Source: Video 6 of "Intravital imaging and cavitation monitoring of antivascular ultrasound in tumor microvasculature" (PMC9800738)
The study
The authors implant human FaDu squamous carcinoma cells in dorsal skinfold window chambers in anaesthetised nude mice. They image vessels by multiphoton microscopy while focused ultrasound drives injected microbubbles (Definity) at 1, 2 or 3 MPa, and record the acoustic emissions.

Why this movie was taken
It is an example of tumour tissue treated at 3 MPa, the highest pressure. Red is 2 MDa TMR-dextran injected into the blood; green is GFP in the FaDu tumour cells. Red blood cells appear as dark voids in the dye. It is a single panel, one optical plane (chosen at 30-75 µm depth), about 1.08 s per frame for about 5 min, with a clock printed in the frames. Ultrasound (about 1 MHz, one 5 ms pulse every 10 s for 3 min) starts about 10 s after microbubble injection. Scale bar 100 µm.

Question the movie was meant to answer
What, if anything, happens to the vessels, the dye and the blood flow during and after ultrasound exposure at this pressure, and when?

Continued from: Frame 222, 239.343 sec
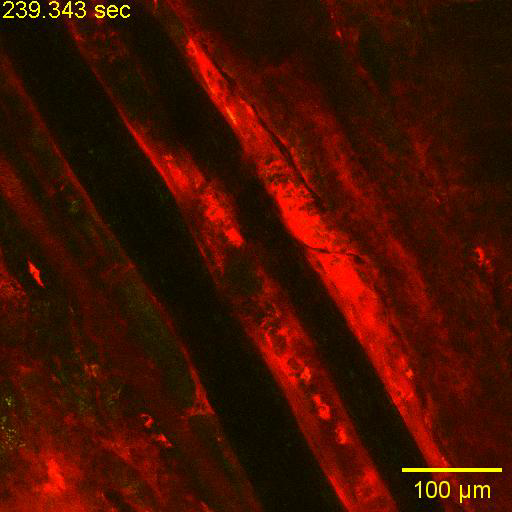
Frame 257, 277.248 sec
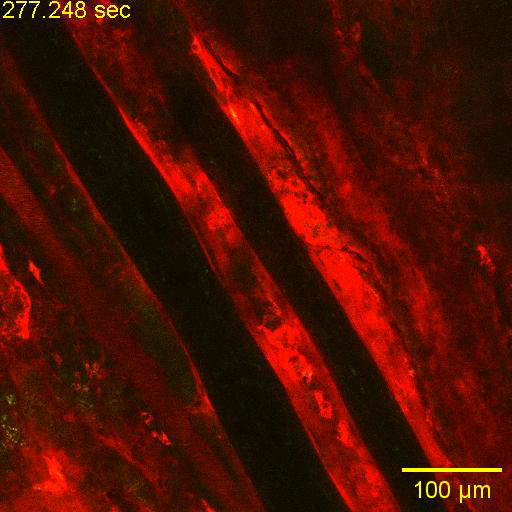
Flow is probably restored in the straight left vessel, while the middle vessel remains obstructed. Along the left vessel's old course, the band brightens and nears its original width of about 30 µm, and its fine cross-striations become as distinct as before ultrasound from about 255 seconds. They change between scans although neighbouring tissue does not, as flowing red cells would make them do. Beside it, at the far left, a vessel-like bright outline around a mottled centre fills in and is clear by about 252 seconds. The elongated perivascular cell barely moves, arguing against a large shift, although slight depth relaxation could help expose both vessels.

In the middle vessel, dextran fills the upstream lumen more evenly and brightens around the flecks below, while the dark patch narrows but persists. Its upstream pattern, restless until about 245 seconds, becomes fixed again. The flecks keep their order, so plasma is probably seeping past packed red cells without carrying them along.

In the huge vessel, red-cell-sized voids spread through the plasma pocket near 258 seconds, thin out by 271, then reappear. Cells may be drifting, but small depth changes would look similar. The haze beyond that vessel brightens, so slow leakage or refilling of a neighbouring vessel is possible; the lower-left leak does not clearly grow.

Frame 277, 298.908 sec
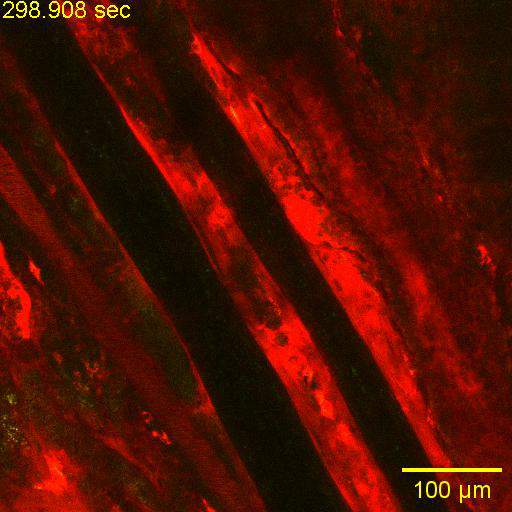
Five minutes in, recovery is selective: the straight left vessel appears to flow, while the middle vessel is still obstructed. In the left vessel, cross-striations stay as distinct as before ultrasound and keep changing between scans, and the outlined structure beside it fills more brightly.

In the middle vessel, the plasma flecks keep their order while plasma broadens around them. A dark clump some 15-20 µm across holds its place at the edge of the dark patch, and from about 289 seconds a second void, roughly 12 µm across, rounds up in the plasma just beyond it. At that size these are probably red-cell clumps, perhaps with clot, which flow would have carried away.

Beyond the huge vessel's bright margin, the dextran haze lengthens by several tens of micrometres into a blurred band. That is only a few micrometres per second, so plasma is probably seeping. My leakage reading is uncertain: the haze may lie within the vessel's original 100 µm width, as plasma seeping through packed cells.

Upstream of the partition, the plasma pocket clears while cells gather along its far side, consistent with slow separation. The lower-left leak does not clearly grow.

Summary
The tumour's vessels hold flowing red cells and dextran-labelled plasma behind a thin endothelium, and ultrasound stresses that wall through oscillating or collapsing microbubbles. Until about 11 s the striated lumens suggest perfusion. Near 12.7 s the tissue jolts. By 13.0 s dextran pools between the left vessels, a bright focus bursts from the huge vessel's far wall, and left loops and the middle vessel widen, so several walls have probably torn or given way. The straight left vessel collapses by about 17 s, while the middle vessel is about 45% wider by 29 s. The lower-left leak grows until about 33 s and the far-wall leak until about 70 s. By 37-50 s the middle vessel holds a nearly fixed pattern, and by 62 s part of the huge vessel also appears near arrest. Jolts near 62.6, 82.6, 112.5, 152.4, 162.4 and 182.3 s, with a slight one near 132.5, carry this blood with the tissue. At about 203-207 s plasma abruptly floods upstream parts of the middle and huge vessels, and by 230-255 s the straight left vessel shows flow-like striations again. The middle vessel stays plugged at 299 s.

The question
The movie answers most of it. It shows rapid dye escape at two or more sites, local dilation, loss of normal flow within seconds to tens of seconds, and partial recovery starting roughly 10-20 s after the scheduled end of ultrasound; compare 0, 13.0, 43.3, 202.5 and 298.9 s. No pulse marker, bubble signal or untreated control appears in this movie, but visible jolts keep a ten-second rhythm matching the pulses. In the same study, a 1 MPa tumour movie shows no such jolts, and another 3 MPa movie shows large ones about ten seconds apart, so ultrasound is the likely cause. Violent bubble collapse is a known route to vessel damage, and blood flow can return within 5 to 30 minutes of such treatment (PMC10405856). Tissue displacement and depth shifts still limit measurement of constriction, leaked volume or refilling, and arrest is more certain than its mechanism.

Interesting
First, the movements near 152 and 162 s outlast a 5 ms pulse, relax over seconds and go in opposite directions. A simple push should not reverse, so the smooth dark bands that exclude dye could be skinfold muscle fibres that twitch, though recoil of altered tissue remains possible. I am confident in the ultrasound link but unsure of the twitch. Muscle staining, neuromuscular blockade and pulses without bubbles would test it.

Second, the middle vessel broadens and fills up to the dark bands between 13 and 34 s. This could be true dilation of a weakened wall, or plasma and cells leaked along a tissue cleft. My confidence is low. Endothelial labelling with fast z-stacks would show where the wall lies.

Third, the straight left vessel regains striations that change from scan to scan while the middle vessel keeps its dark clumps. This suggests selective reperfusion, with red-cell plugs or clots holding some branches shut. My confidence is moderate, because depth also changed. Line-scan velocimetry, with platelet and fibrin labels, would distinguish these.

